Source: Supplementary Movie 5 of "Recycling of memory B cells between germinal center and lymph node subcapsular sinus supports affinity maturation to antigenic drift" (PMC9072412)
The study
The authors immunize mice in the foot or hock and follow B cells that have been activated and are emerging from germinal centers in the draining lymph node. They use live imaging, flow cytometry and gene-deficient mice to ask where these cells go and what guides them.

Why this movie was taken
It looks at B cells near the macrophages of the subcapsular sinus, the space under the lymph node capsule where incoming lymph, and the antigen it carries, arrives. It is intravital two-photon imaging of the exposed popliteal lymph node of an anaesthetised Cγ1Cre mTmG mouse, 8 days after immunization with NP-CGG in alum. Green: eGFP, switched on permanently in B cells after T cell-dependent activation. Red: membrane tdTomato in stroma. Blue: injected anti-CD169 antibody, labelling subcapsular sinus macrophages. Single panel; the white box was drawn by the authors and its meaning is not stated. Z stacks were generally taken every 30-40 s; the printed clock runs from 0 to about 40 min. Scale bar 30 µm.

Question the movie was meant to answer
How do the green B cells behave in relation to the CD169-labelled macrophages over time?

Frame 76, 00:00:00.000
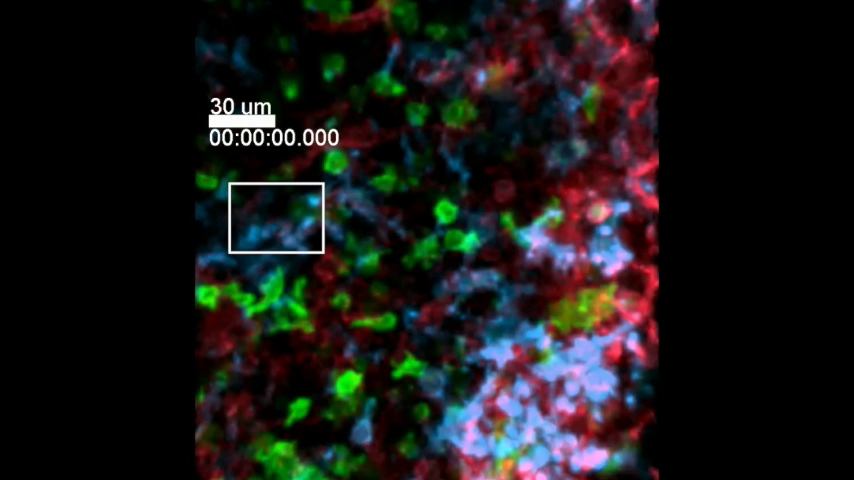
Eight days after immunization, B cells that have responded with T cell help occupy the outer popliteal node alongside the macrophages that first meet lymph-borne antigen. Subcapsular sinus macrophages, labelled by anti-CD169, line the sinus floor; in other studies they hold antigen on their surface, extend processes into the follicle below, and pass antigen to B cells. Cre driven from the Cγ1 locus marks B cells permanently, so eGFP reports a history of activation, not current identity: a cell could be a germinal center emigrant, memory cell or plasmablast. The movie asks whether these cells merely pass the macrophages or linger, touch and crawl along them.

At the outset the two populations are already intermingled. The macrophages form a dense cluster beside tdTomato-bearing stroma, probably the sinus lining and capsule, while thinner CD169-positive strands thread among the B cells elsewhere. Many B cells are rounded, but one is drawn out with a broad end and a narrow tail, the polarised form of a crawling lymphocyte, and several irregular, branched ones lie against CD169-positive material, suggesting they are squeezing around or probing it. Overlap in depth could mimic contact, and one time point cannot show whether any cell is migrating or held.

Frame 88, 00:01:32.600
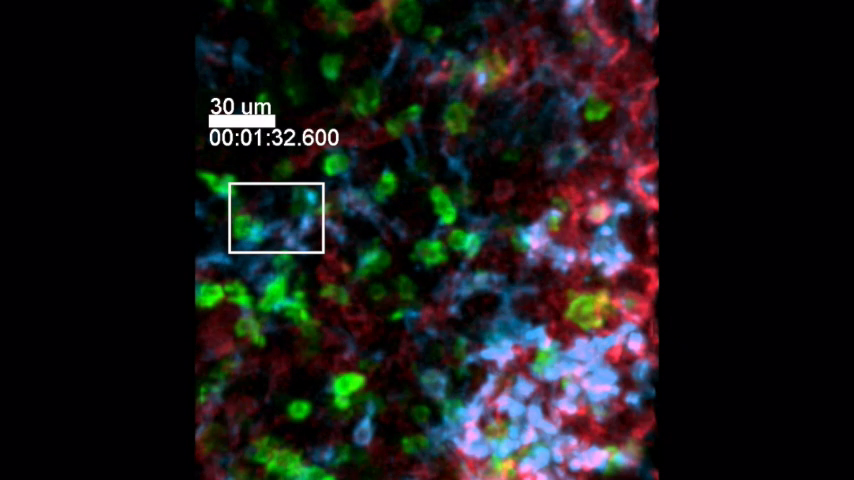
The activated B cells are actively motile, while the macrophages act as an almost fixed scaffold: within 93 seconds many B cells remodel or shift, yet the CD169-positive cluster, strands and pear-shaped cell hold their positions, so the B cell changes cannot be tissue drift. The tailed cell confirms its polarity: its rear pulls in by more than 15 µm while its broad end edges toward a CD169-positive patch, and only a sliver remains, probably because it slipped out of the imaged depth. That fits actomyosin contraction driving the rear forward.

Other B cells switch form. A round one stretches out, and an irregular one within the stroma compacts, as if squeezing through and then regaining space. In the boxed area, a rounded B cell comes into view against CD169-positive strands. Several round cells barely move, including one beneath the stromal strands away from the main cluster, so pausing does not require that cluster. Whether close neighbours are adhering or merely passing remains open.

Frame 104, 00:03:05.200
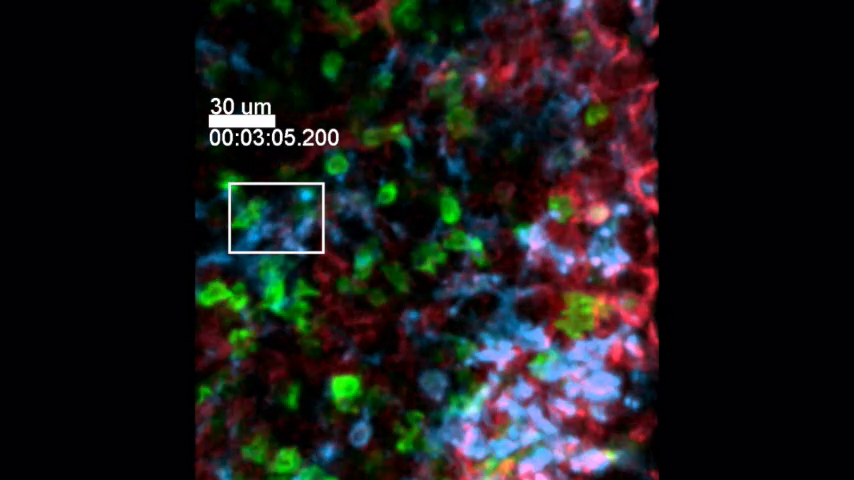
The activated B cells keep reshaping against a macrophage network that stays nearly fixed, and the boxed cell suggests lingering or crawling rather than simply passing. This rounded B cell becomes compact and angular, then spreads into a ragged, lobed form, its body advancing only about 6 µm in 93 seconds while it stays beside the same CD169-positive strands. Actin-driven protrusions probably let it explore the macrophage surface, possibly through integrin adhesion, though squeezing through a tight gap would look similar.

Below the box, another B cell overlapping CD169 signal lengthens, then shortens again, as expected of a crawling cycle. Near the capsule-side stroma, a B cell rounds out beside a macrophage patch where only a small profile was visible before, probably rising into the imaged depth. Lobed B cells also occur away from dense CD169 signal, and a round one next to a macrophage strand hardly moves, so neither probing shape nor arrest depends simply on macrophage proximity.

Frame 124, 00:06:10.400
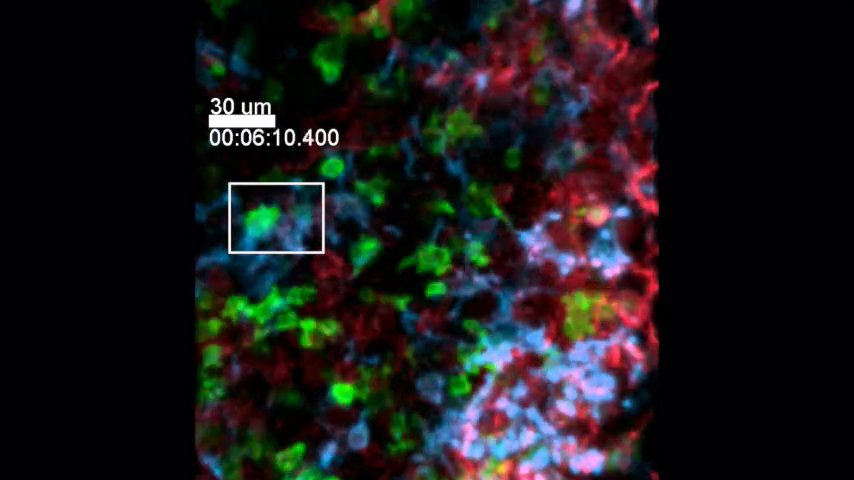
The activated B cells show two behaviours around the macrophages: some stay for minutes, others appear to crawl off. The boxed B cell spreads, compacts, elongates and rounds up again, yet ends only about 8 µm from where it began, still over the same CD169-positive strands. Contact now spanning more than four minutes makes a simple pass less likely and fits slow crawling with repeated probing, perhaps for displayed antigen, although confinement could look alike.

By contrast, beside the macrophage patch nearer the capsule, a small B cell profile stretches out, and its body then fills at the end away from the patch, leaving a thin tail pointing back to it. This looks like departure with a rear still adhering, though a process extended toward the macrophages is possible.

Below the box, B cells shift off the strands into a crowded chain, so they may also be touching one another. A bright B cell away from the main cluster remains nearly stationary, again showing that pausing does not require dense macrophage contact.

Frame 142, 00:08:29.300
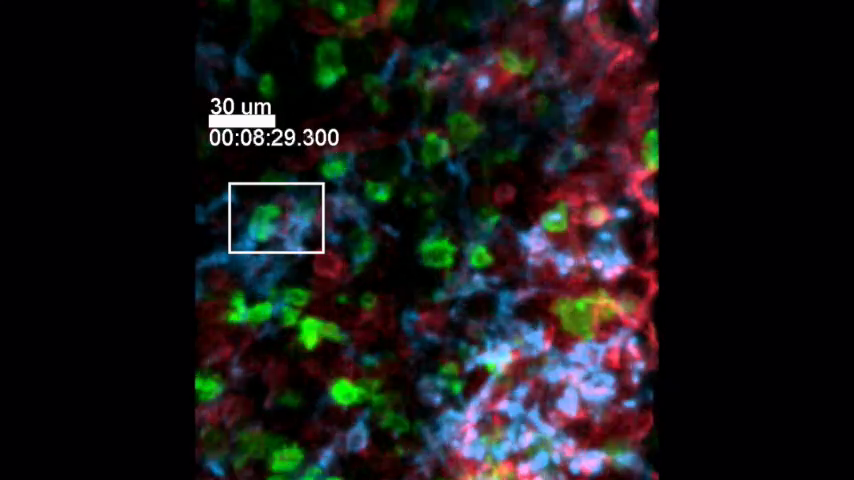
The activated B cells keep turning over beside the macrophages, but the boxed one stays: about seven minutes after coming into view it has reshaped and crept roughly 10 µm in all, less than 3 µm of it since the last view, always along the same CD169-positive strands. That is about 1.5 µm/min, so it is slowed rather than fixed, by adhesion or a tight space. CD169 signal around it has also risen by about 40% since the start, while the main cluster's has not, so macrophage processes may be gathering here, although a local depth change could add to this.

At the patch nearer the capsule, the tailed B cell loses its tail within 46 seconds and then largely fades from view, supporting rear release and departure, probably into another depth. Another B cell appears at the same patch, first as a small profile and then as an eGFP ring around a CD169-bright core. It may be wrapping a macrophage process or carrying a membrane fragment; lymphocytes acquire such fragments in other studies, though overlap in depth could mimic this.

In the middle, a small B cell moves up against a larger one, touches it, then is no longer distinct, so B cells also meet each other briefly. The bright stationary cell still has not moved.

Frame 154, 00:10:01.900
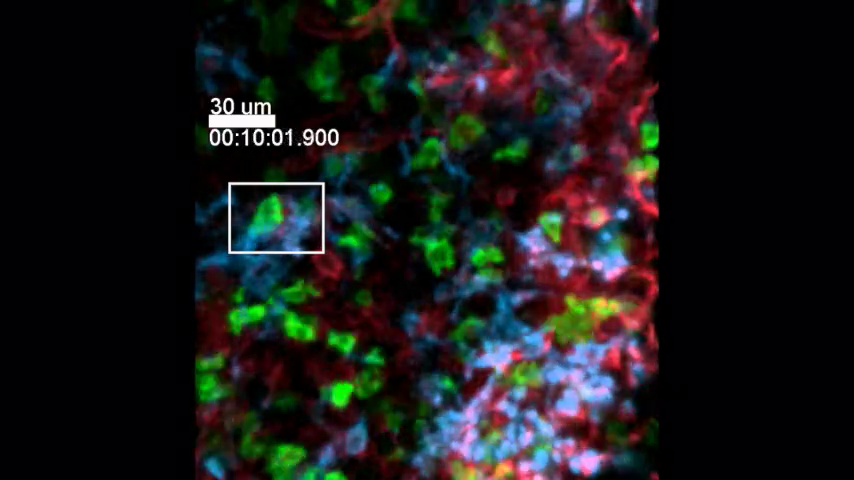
The activated B cells now sort more clearly into those that stay with the macrophages and those that move on. After ten minutes the boxed B cell has lengthened, its broad end edging only about 3 µm while its narrower end remains over the CD169-positive strands. That fits a cell held at one side while the rest stays motile, though a tight gap could hold it too.

Below the box, the crowded chain loosens into separate B cells within about 46 seconds, so those contacts were probably brief. Above and to the side of the box, a B cell fades away and leaves its CD169-positive strands in place, consistent with departure in depth.

At the patch nearer the capsule, the eGFP-ringed B cell becomes a tapered wedge and its CD169-bright core fades. This weakens the idea of a stably carried fragment and favours overlap or a passing contact. Within the main cluster, an eGFP-positive B cell becomes visible among the macrophages, either crawling in from the edge or rising into the imaged depth.

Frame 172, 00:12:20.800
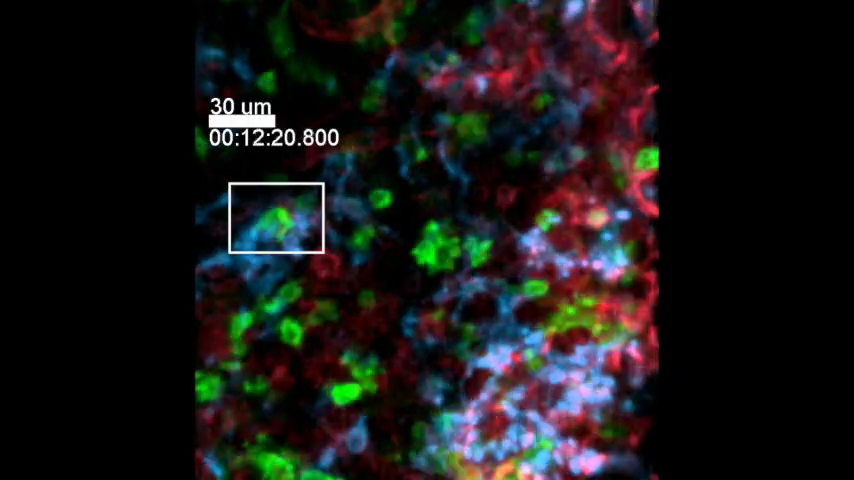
The boxed B cell remains with its macrophage strands while its cortex keeps remodelling. After more than 12 minutes it broadens, then draws into a hooked form, its bright edge curving against CD169-positive material, with a net shift of only about 4-5 µm. That fits a cell probing or gripping the macrophage surface, though it may be bending around an obstacle.

At the patch nearer the capsule, the wedge-shaped B cell flattens and then compacts but stays against the macrophages, so it too lingers.

Below the box, one B cell of the former chain vanishes within 46 seconds. The stroma also changes slightly in profile, so a depth shift could contribute. In the middle, eGFP-positive profiles gather into a lobed mass about 20 µm wide, probably two or more B cells pressed together, and a neighbour closes in on it. Clustering therefore also occurs away from dense CD169 signal.

The bright stationary B cell now stretches into an oval, so it is paused rather than inert.

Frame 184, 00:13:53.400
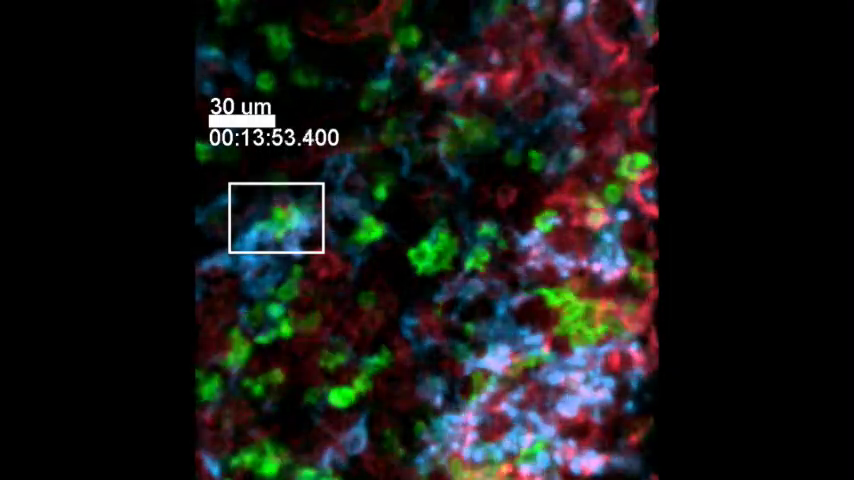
The activated B cells keep exchanging around the macrophages, while the boxed cell stays on its strands past 13 minutes. It has crept about 18 µm along them in the 12 minutes since it came into view, roughly 1.5 µm/min and mostly in one direction, so retention here means slow crawling over the macrophage rather than a standstill. Its hook first broadens, then becomes a dimmer, uneven eGFP profile with CD169 signal over and beside it. It is probably tucking deeper among macrophage processes, though it could be starting to leave in depth. The B cell at the patch nearer the capsule barely moves, a second case of lingering.

In the middle, the lobed B cell mass pulls in its protrusions and compacts, while the approaching neighbour stays separate and resolves into two profiles, so the earlier approach did not lead to joining.

Beside the main cluster, an oval B cell meets a patchy eGFP area that brightens into a branched sheet about 35 µm long. That is too large for one ordinary lymphocyte, so several B cells are probably crowding together, although another eGFP-expressing cell type is possible. Round B cells also come into view across the upper tissue, through migration or a small depth shift.

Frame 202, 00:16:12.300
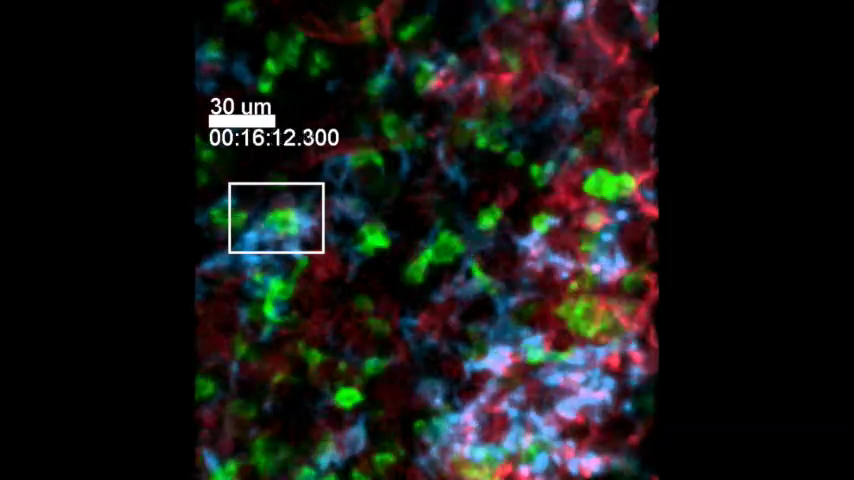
The activated B cells keep reorganising around the macrophages, and the boxed cell has not left: after more than 16 minutes its uneven profile shrinks, then refills, briefly shows as an eGFP rim around a darker centre, and ends as a rounded body over the same strands. This counters my earlier suggestion of departure and strengthens retention. A second B cell appears at the box edge beside it, so the site may draw several cells. Just below, B cells draw out into a branched form with a thin process toward the strands, probably probing or squeezing.

The B cell at the patch nearer the capsule again barely moves. Close by, against stroma, two separate B cells meet within 46 seconds and stay pressed together, a longer contact than the chain's.

In the middle, the compact mass stretches into two joined lobes, supporting two cells, though one cell trailing its rear is possible. The branched sheet extends a bright lobe, then rounds up dimmer as that lobe disappears, as expected if several cells were crowded. The pear-shaped macrophage blurs, so some disappearances may be depth shift.

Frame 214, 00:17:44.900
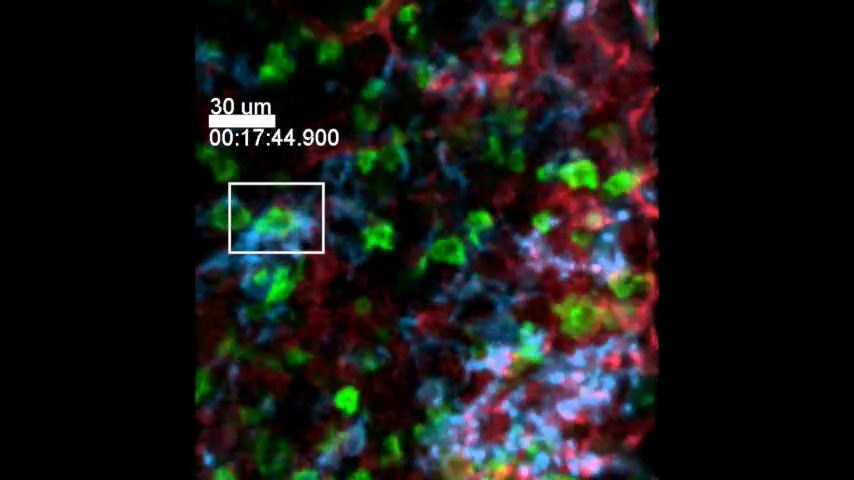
The activated B cells split into persistent macrophage contacts and short B cell encounters. The boxed B cell, now followed past 17 minutes, stretches from a rounded body into an oval with a brighter rim, yet shifts only about 4 µm and stays over its CD169-positive strands; its neighbour at the box edge also remains. The B cell at the patch nearer the capsule still barely moves. Such retention fits adhesion to the macrophage surface, though confinement is not excluded.

Against the stroma, by contrast, the pressed pair separates within 46 seconds, so that contact was briefer than I implied. One partner then moves roughly 10 µm in total, ending beside a small CD169-positive profile, probably crawling on.

In the middle, the second lobe thins to a tail and then a fragment while the main body hardly advances. A dim remnant of the lobe lingers beyond the fragment, and the body gains nothing from it, so a second cell sinking out of the imaged depth fits at least as well as one cell retracting its rear. At the main cluster's edge, a B cell enlarges and elongates over CD169 signal, perhaps spreading on macrophages or rising into the imaged depth.

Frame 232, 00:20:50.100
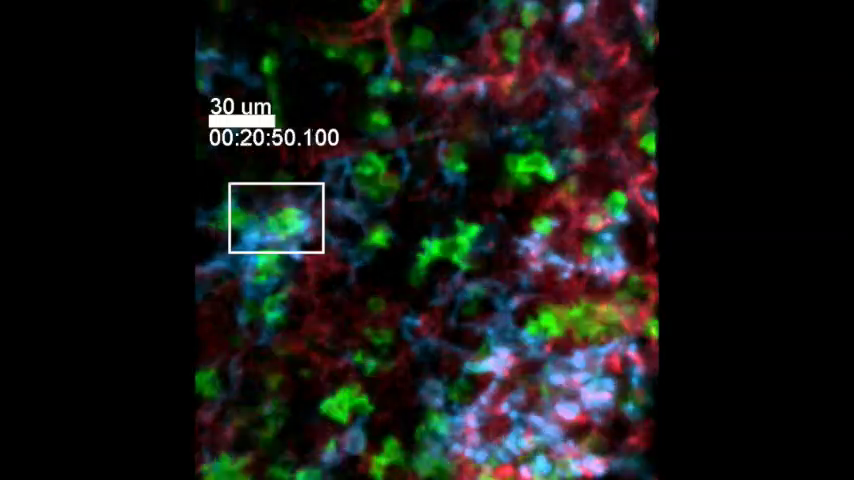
The activated B cells again divide into residents and travellers. The boxed B cell, still over its CD169-positive strands beyond 20 minutes, becomes lobed and moves only about 6 µm, so it is creeping locally, consistent with adhesion or confinement. The B cell at the patch nearer the capsule also stays.

Beside it, the former pair keeps diverging. One partner crawls about 20 µm from the capsule-side stroma in three minutes, roughly 6 µm/min. The other rounds up, then shifts about 10 µm toward the macrophage patch, while a dimmer B cell in that patch moves into stronger CD169 signal. Macrophage sites therefore appear to gain visitors while keeping residents.

In the middle, a body and its neighbour become one branched form about 35 µm across, probably two B cells now touching. The bright, long-paused cell becomes two-lobed, then spreads broadly, through renewed crawling or a second cell joining it.

The sheet turns patchy and stretches out. Its mixed eGFP and tdTomato signal could mean B cells crowded within stroma or another cell type. Altered macrophage profiles suggest some depth shift.

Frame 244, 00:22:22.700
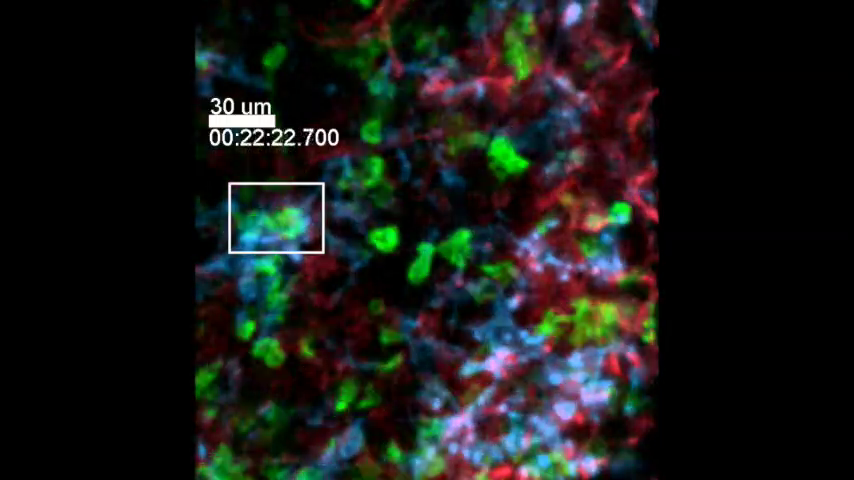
The activated B cells gather further at the boxed macrophage site, while the capsule-side patch loses its long resident. The boxed B cell, past 22 minutes, still sits on its CD169-positive strands, and the neighbour from the box edge has moved in by roughly 10 µm to lie almost against it. This fits a site that draws B cells, perhaps through displayed antigen or adhesion, though a shared tight gap could do the same.

At the patch nearer the capsule, the resident is still bright at 21:36 but only a faint remnant on its macrophage tip by 22:22. After some 14 minutes there it has either left or sunk out of depth, so even a long contact can end abruptly. The newcomer that drew up from the stroma meanwhile rounds up against another CD169-positive profile on the patch's capsule side, shifting only about 4-5 µm.

The partner that left the stroma first shows a broad body with a tail pointing back, then a compact form about 12 µm farther on, so it is crawling at roughly 7-8 µm/min with its rear retracting.

In the middle, the branched form narrows at a bridge, then resolves into two B cells barely touching, confirming a brief encounter. The spread, formerly paused cell also resolves into two profiles, favouring a second cell over spreading. Some macrophage outlines change too, so depth shift may contribute.

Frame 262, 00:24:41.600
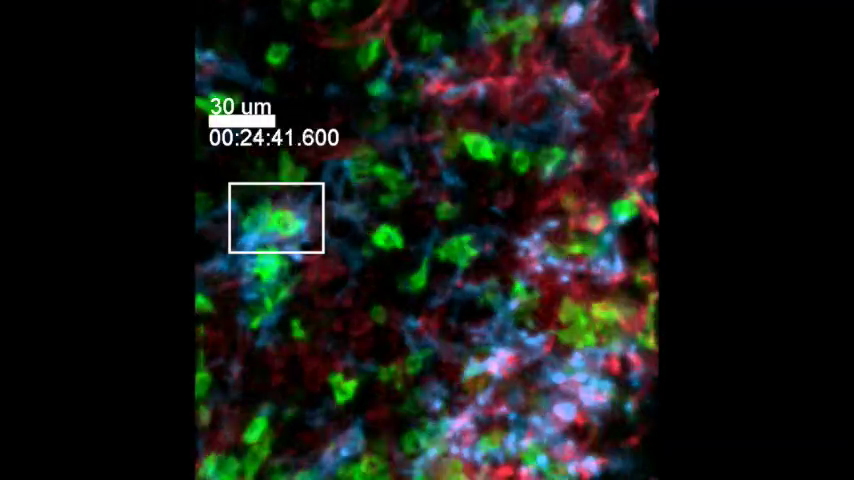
The boxed macrophage site keeps its B cells while contacts between B cells elsewhere come apart. Past 24 minutes, two B cells remain pressed together over the same CD169-positive strands, changing shape but barely advancing. One shows an eGFP rim; since mTmG eGFP is membrane-targeted, a slice through any rounded cell would look like this, so rims alone don't indicate wrapping. Just below, another B cell broadens against the strands, perhaps spreading on the macrophages or rising into the imaged depth. Nearer the capsule, the macrophage tip that had held a resident stays empty, while the newcomer on the patch's capsule side shifts only a few micrometres against its own CD169-positive profile.

In the middle, the touching pair separates: one B cell moves about 8 µm away, its body narrowing ahead of a long tail, as expected if its rear still adheres to its former partner's site or the nearby thin CD169-positive strand. The partner stays and becomes ragged. Toward the stroma, one bright mass becomes two-lobed, then two B cells about 20 µm apart within 93 seconds.

The sheet breaks into adjoining rounded bodies, favouring several crowded cells. Some macrophage profiles dim, so depth shift still contributes.

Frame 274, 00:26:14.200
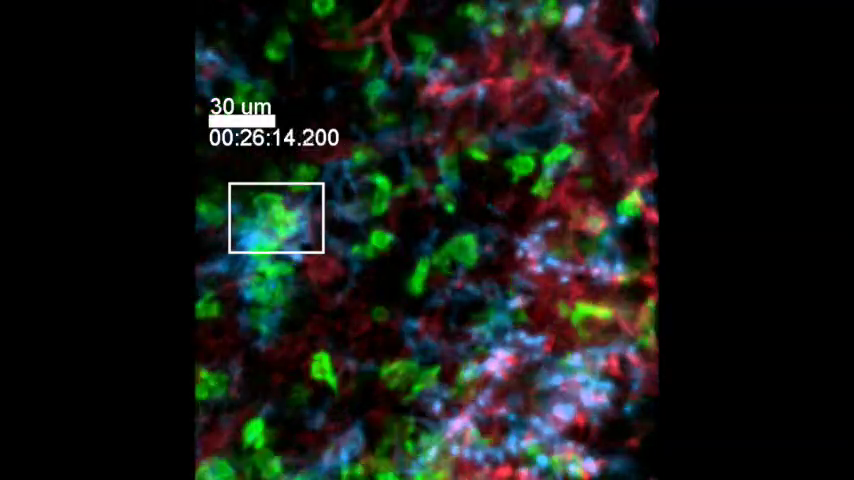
The B cells at the boxed site stay with their macrophages while free-moving cells nearby cycle through extension and rear retraction. Past 26 minutes, the boxed pair first spreads into one broad mass, then becomes lobed and less bright, with eGFP and CD169 signals more interwoven. Below it, the broadened B cell breaks into a mottled pattern along the strands. Both changes suggest cells working in among macrophage processes, although overlap in depth would look similar.

In the middle, the tailed B cell withdraws its roughly 10 µm tail while its body hardly moves, so its rear has let go without yet driving it forward. Away from the main cluster, a lobed B cell elongates and then advances about 13 µm with its tail pointing back, crawling at roughly 8 µm/min.

Toward the stroma, one of the recently separated B cells shrinks to a sliver, probably leaving in depth. The sheet loses its rounded portion, fitting dispersal of crowded cells, but depth shift may contribute.

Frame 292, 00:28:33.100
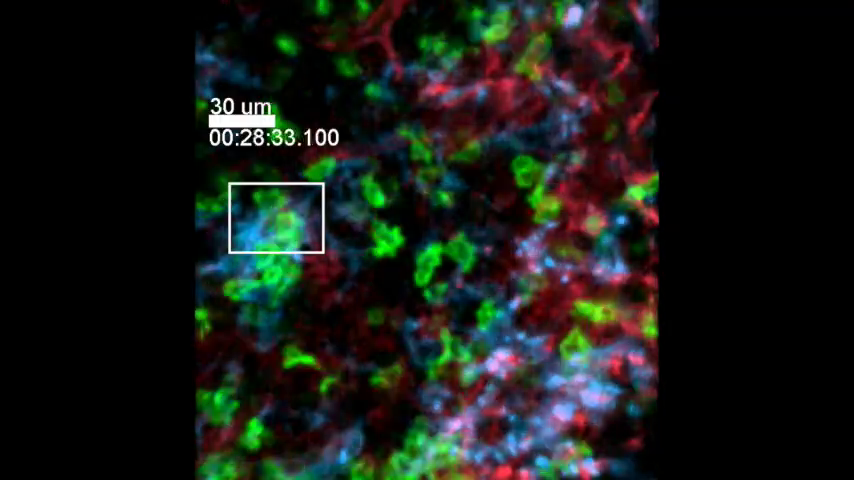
The boxed macrophage site holds its B cells, and eGFP-bearing cells grow denser around the macrophages. Past 28 minutes the boxed pair has drawn apart: a rounded B cell stays over the CD169-positive strands, while a smaller profile sits about 14 µm away at the edge of the dense signal. Just below, the mottled area resolves into bright, adjoining B cell outlines, one reaching out along the strands. Continued adhesion or recruitment fits, although cells rising into the imaged depth would look similar.

In the middle, the cell that had withdrawn its tail forms two lobes joined by a waist, then draws up a few micrometres toward its former partner. This probably reflects squeezing through a gap or carrying the cell body into a new front. The lower crawling B cell sends out three arms, then settles into a thin wedge about 12 µm farther on, as if competing protrusions resolved into one direction.

At the main cluster's lower edge, several B cells now crowd against macrophages in a mass covering some 550 µm². Between the sheet and the main cluster, a separate ring-shaped B cell comes into view while the sheet's remainder brightens. This favours a group of individual B cells, although depth shift may contribute.

